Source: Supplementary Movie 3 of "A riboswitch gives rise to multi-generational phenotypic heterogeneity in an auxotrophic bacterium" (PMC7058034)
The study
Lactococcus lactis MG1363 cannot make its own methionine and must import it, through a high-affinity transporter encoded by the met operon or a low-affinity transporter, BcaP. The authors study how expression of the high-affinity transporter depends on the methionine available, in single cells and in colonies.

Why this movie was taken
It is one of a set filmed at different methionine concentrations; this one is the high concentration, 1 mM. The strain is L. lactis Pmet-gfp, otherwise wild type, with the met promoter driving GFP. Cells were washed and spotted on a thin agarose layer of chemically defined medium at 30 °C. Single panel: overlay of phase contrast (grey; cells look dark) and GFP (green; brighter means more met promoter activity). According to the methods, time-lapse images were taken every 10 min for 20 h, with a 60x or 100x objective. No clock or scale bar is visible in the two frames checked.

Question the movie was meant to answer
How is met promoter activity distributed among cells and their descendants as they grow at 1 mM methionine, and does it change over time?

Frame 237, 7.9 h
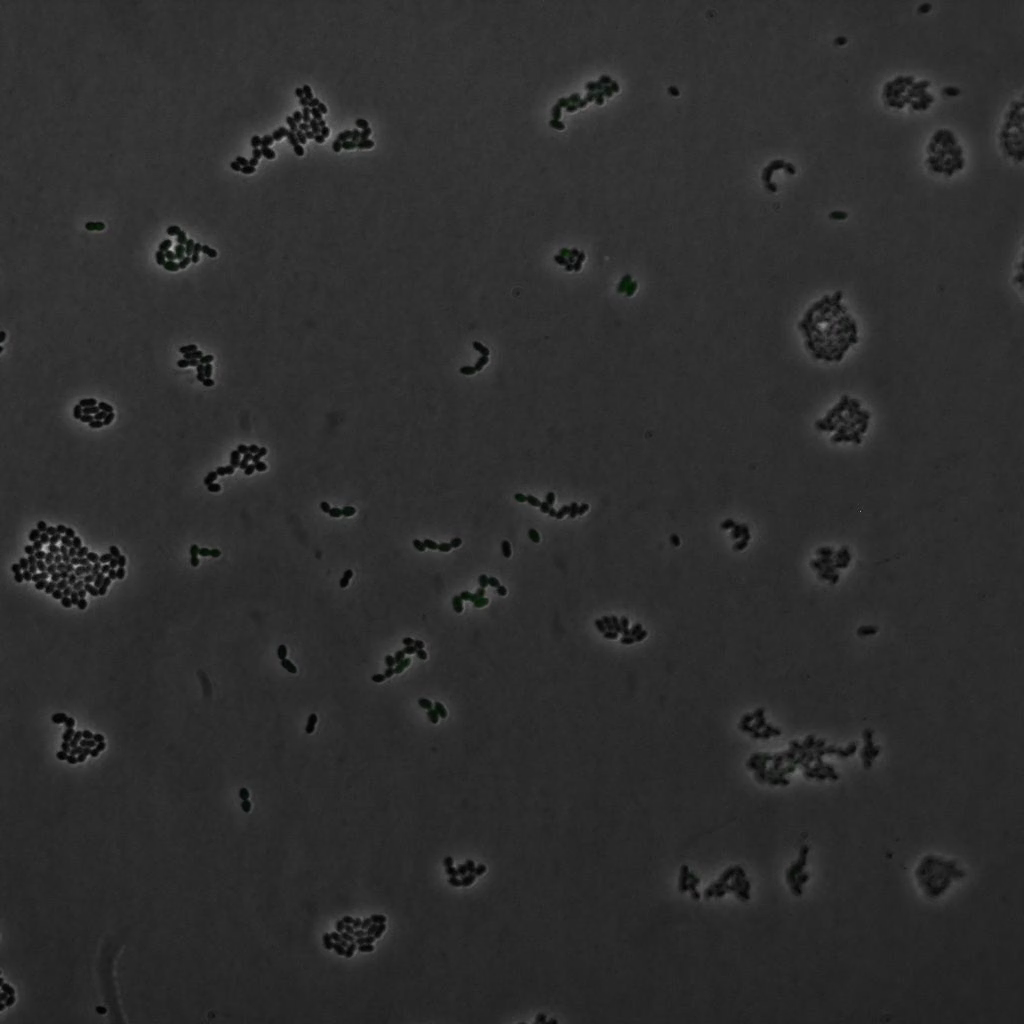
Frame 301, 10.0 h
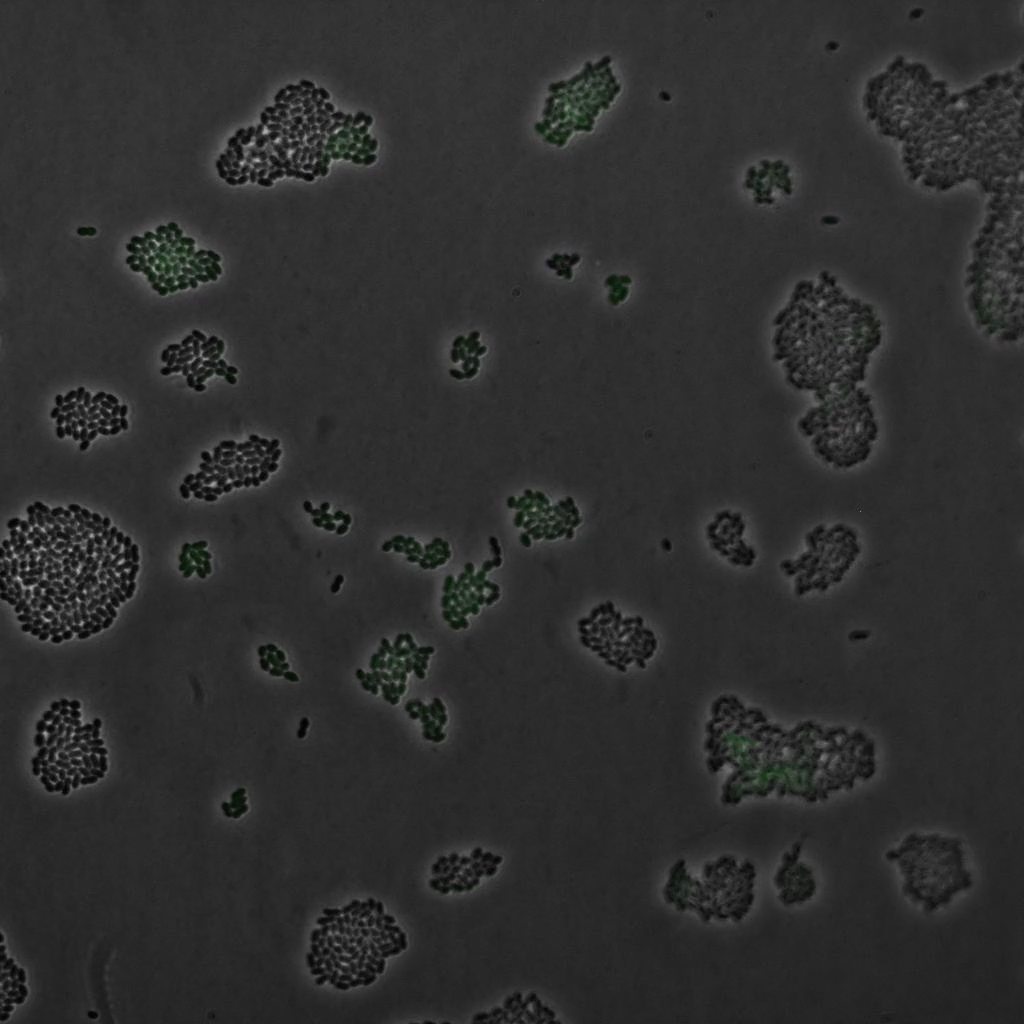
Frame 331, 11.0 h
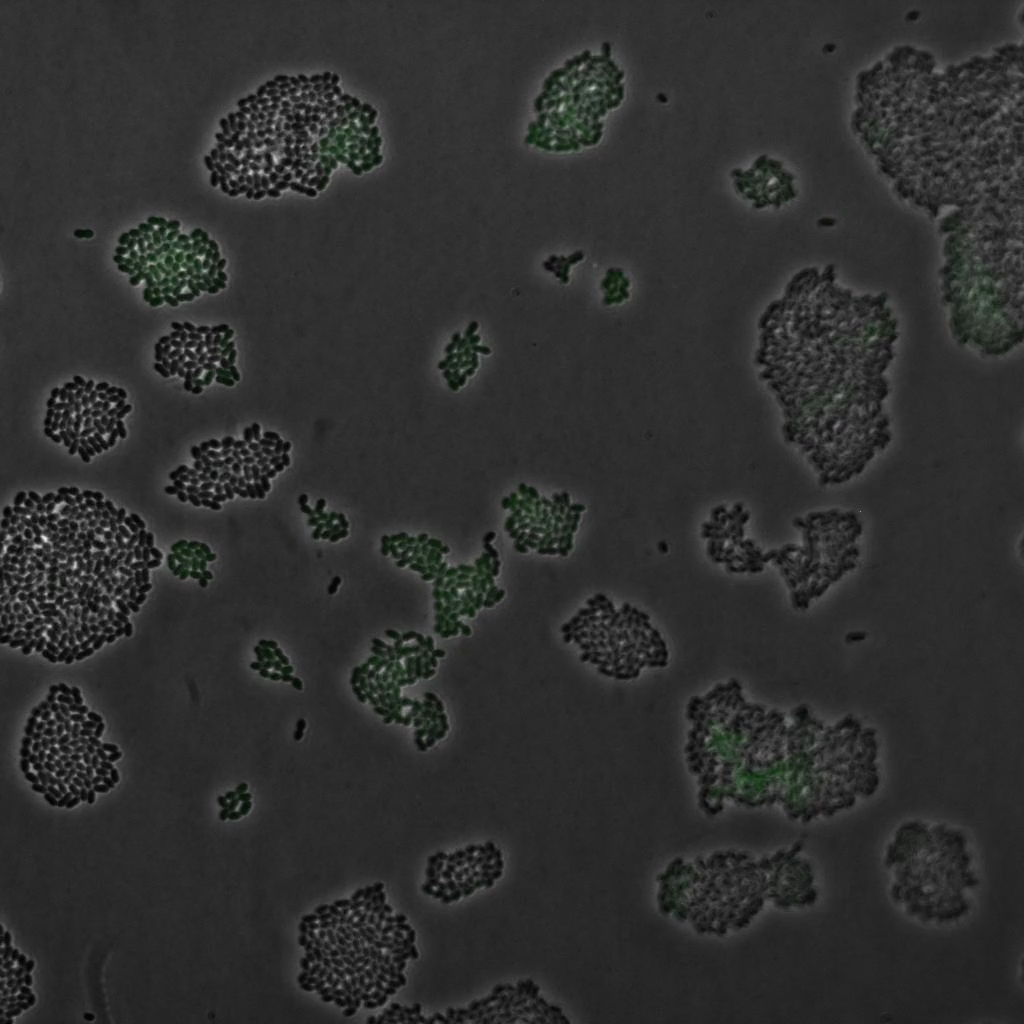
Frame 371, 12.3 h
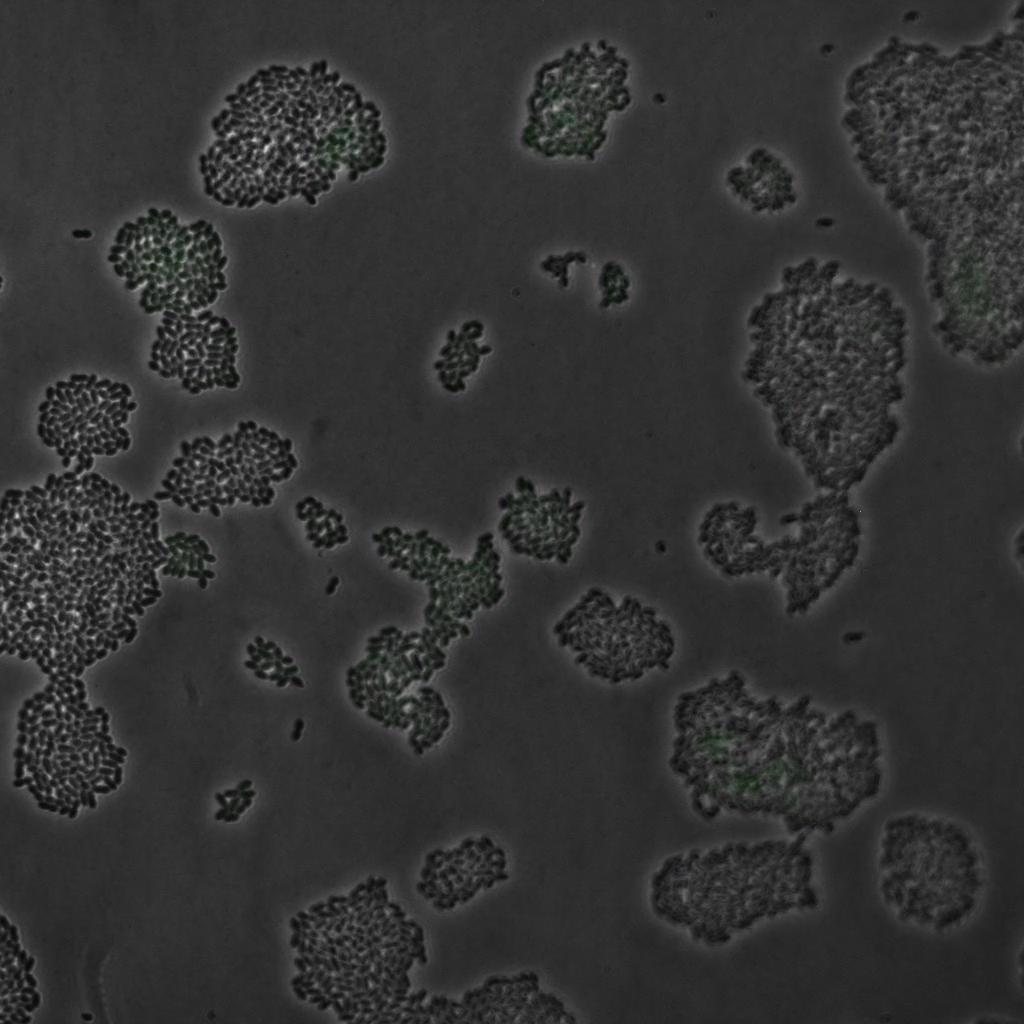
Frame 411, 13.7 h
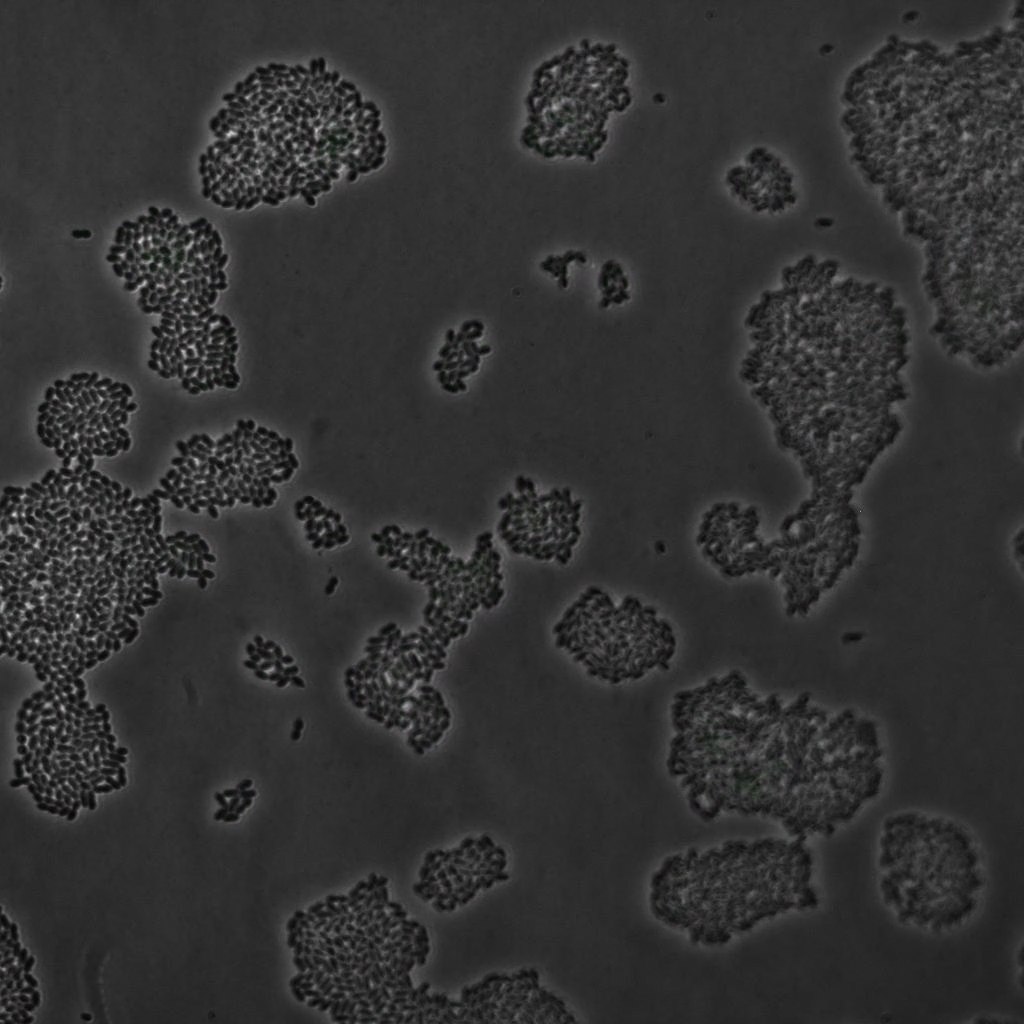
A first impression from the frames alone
Met promoter on and off lineages grow side by side at plentiful methionine, with sharp borders. Seen: at 1 mM methionine, whole clusters brighten while multiplying, and adjacent colonies stay dark. Where a positive and a dark cluster fuse, the border stays sharp, and the small positive cluster keeps its signal as the largest dark colony approaches it. Known: met genes in related bacteria are usually derepressed by methionine shortage, so a uniform off state was the simple expectation. Inference: neighbours sharing one environment hold different, heritable expression states, which suggests a bistable or very slowly switching control layer, for instance a scarce T-box RNA or feedback through uptake.

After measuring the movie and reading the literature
Green and dark bacterial families despite abundant methionine
In one movie at 1 mM methionine, where the paper says differences between cells are absent, 13 of 19 bacterial clusters that began faintly green were clearly green at 11 hours while none of 10 that began dark was green on average (one had a green patch), and the green signal then faded everywhere; why is untested.

Several tests that this finding needs could not be run: there is no constitutive reporter in the field, no control of pre-culture or of methionine over time, and the GFP display is clipped at zero. Fig. 5 of the paper, which covers wild-type flow data at 1 mM, was not viewed.

Lactococcus lactis must import methionine. The paper reports heritable on and off lineages for its high-affinity transporter operon at low and standard methionine, and says the difference is absent at 1 mM. Movie 3 is the 1 mM case.

The pixels confirm green and dark clusters side by side. At 11.0 h, 684 of 1095 cell-sized spots sat at the display floor and 372 well above it. In the one merged colony measured, the border is as steep as the outer edge of an isolated colony.

The difference was present early. Of 19 clusters with GFP at 0.7-3.3 h, 13 were clearly positive at 11 h; of 10 without, none was by cluster mean (Spearman 0.92, n=29). There are exceptions: cluster 5 began dark and shows a green sector, cluster 39 lost its signal, and cluster 10 was partly dark before becoming all green.

In fourteen positive or mixed clusters, chosen by outcome, GFP per area halved over 7 h as area doubled, then rose from 1.9 to 6.7 while area grew four-fold. Carry-over alone cannot do that. Nine dark clusters stayed at the floor. Total GFP in the positive set then fell 12-fold in two hours with 21% more area, too fast for dilution. Whether promoter activity or GFP brightness changed is untested.

By eye, similar lineages appear in 3 of 5 other movies (1, 2, 8) and in neither delta-met movie.

Most of this is the paper's own result extended to 1 mM. Its 1 mM panel shows this same field after the signal had gone, by eye near 12.5-13 h. Its 48 h colony data support a uniform low endpoint, while its flow histograms at high methionine are broad.

Seen, then: early GFP status predicts later cluster status in one field at 1 mM. Inferred: an inherited state brought from pre-culture and re-expressed during growth. Not shown: bistability at constant 1 mM, or any mechanism. Swapping the pre-culture, followed by growth at constant 1 mM with a constitutive second colour, would separate fading memory from true bistability.

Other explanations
(a) Passive carry-over of old GFP only. For: displayed total is flat or lower for 7 h. Against: GFP per area then rises 3.6-fold while area grows 4-fold, which any constant display floor leaves as a net gain. The displayed 14-fold total rise is inflated by clipping; with an assumed hidden floor of 3 units it is about 8-fold. About 5%.
(b) Graded expression made to look on/off by clipping. For: dark cells sit exactly at zero, and cluster means form a continuous range from about 0.2 to 9. Against: 70 of 1095 spots lie between 0.01 and 5. About 35% as an account of the bimodality; not tested.
(c) Slower growth concentrates GFP. Area growth 0.54 against 0.58 doublings/h, p=0.10; rho -0.30, p=0.11. The direction fits this rival, and n is small, so it is not excluded as a contributor; it cannot give a net gain. About 10%.
(d) Uneven illumination or local environment. Excluded only at the measured border; several isolated positives are central and no flat-field test was made. About 10% as a contributor.
(e) GFP brightness change (pH, oxygen) instead of promoter activity. Could produce the dip and rise and perhaps the collapse; does not explain neighbours differing. About 20% for the rise.
(f) Mutation or reporter loss: not tested in these cells. About 5%.

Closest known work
PMC7058034 (source, opened; nearest): same strain, promoter, inheritance, sectors and borders, with single-cell heterogeneity already shown at 0.27 mM, above its colony threshold. Left as new: only that lineage differences also appear for some hours at 1 mM in this field, and their dip, rise and collapse.
PMC7375092 (same group, biosensors; opened for matching passages only): homogeneous GFP from the housekeeping PfbaA promoter in L. lactis; returned passages do not describe Pmet heterogeneity.
Not opened, openings seen in search only: PMC10359894 (lineage memory of mar operon expression), PMC2652393 (heritable change in a bistable network), PMC3771891 (S. aureus met T-box), PMC5293160 (nutrient-history memory in yeast GAL). Same kinds of idea, different systems.

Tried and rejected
Looked for dark founders turning positive: 0 of 10 by cluster mean, but cluster 5 has a green sector and its founders were not traced. Growth difference: not significant, direction fits dilution. Border width: no wider than one isolated colony edge; the comparison output was cut off after one frame. Frame duplication and drift checked; clipping present; right side out of focus. The positive and dark sets in a check were chosen by outcome. Early-window values use territories drawn from frame 281, so mixed clusters are averaged, and checks use different masks. Small negative values late (to -0.05 mean) show compression error. No flat-field test, no lineage tracking, other movies not segmented. Fig. 1 frame match is by eye. The literature search on acid quenching gave nothing usable.

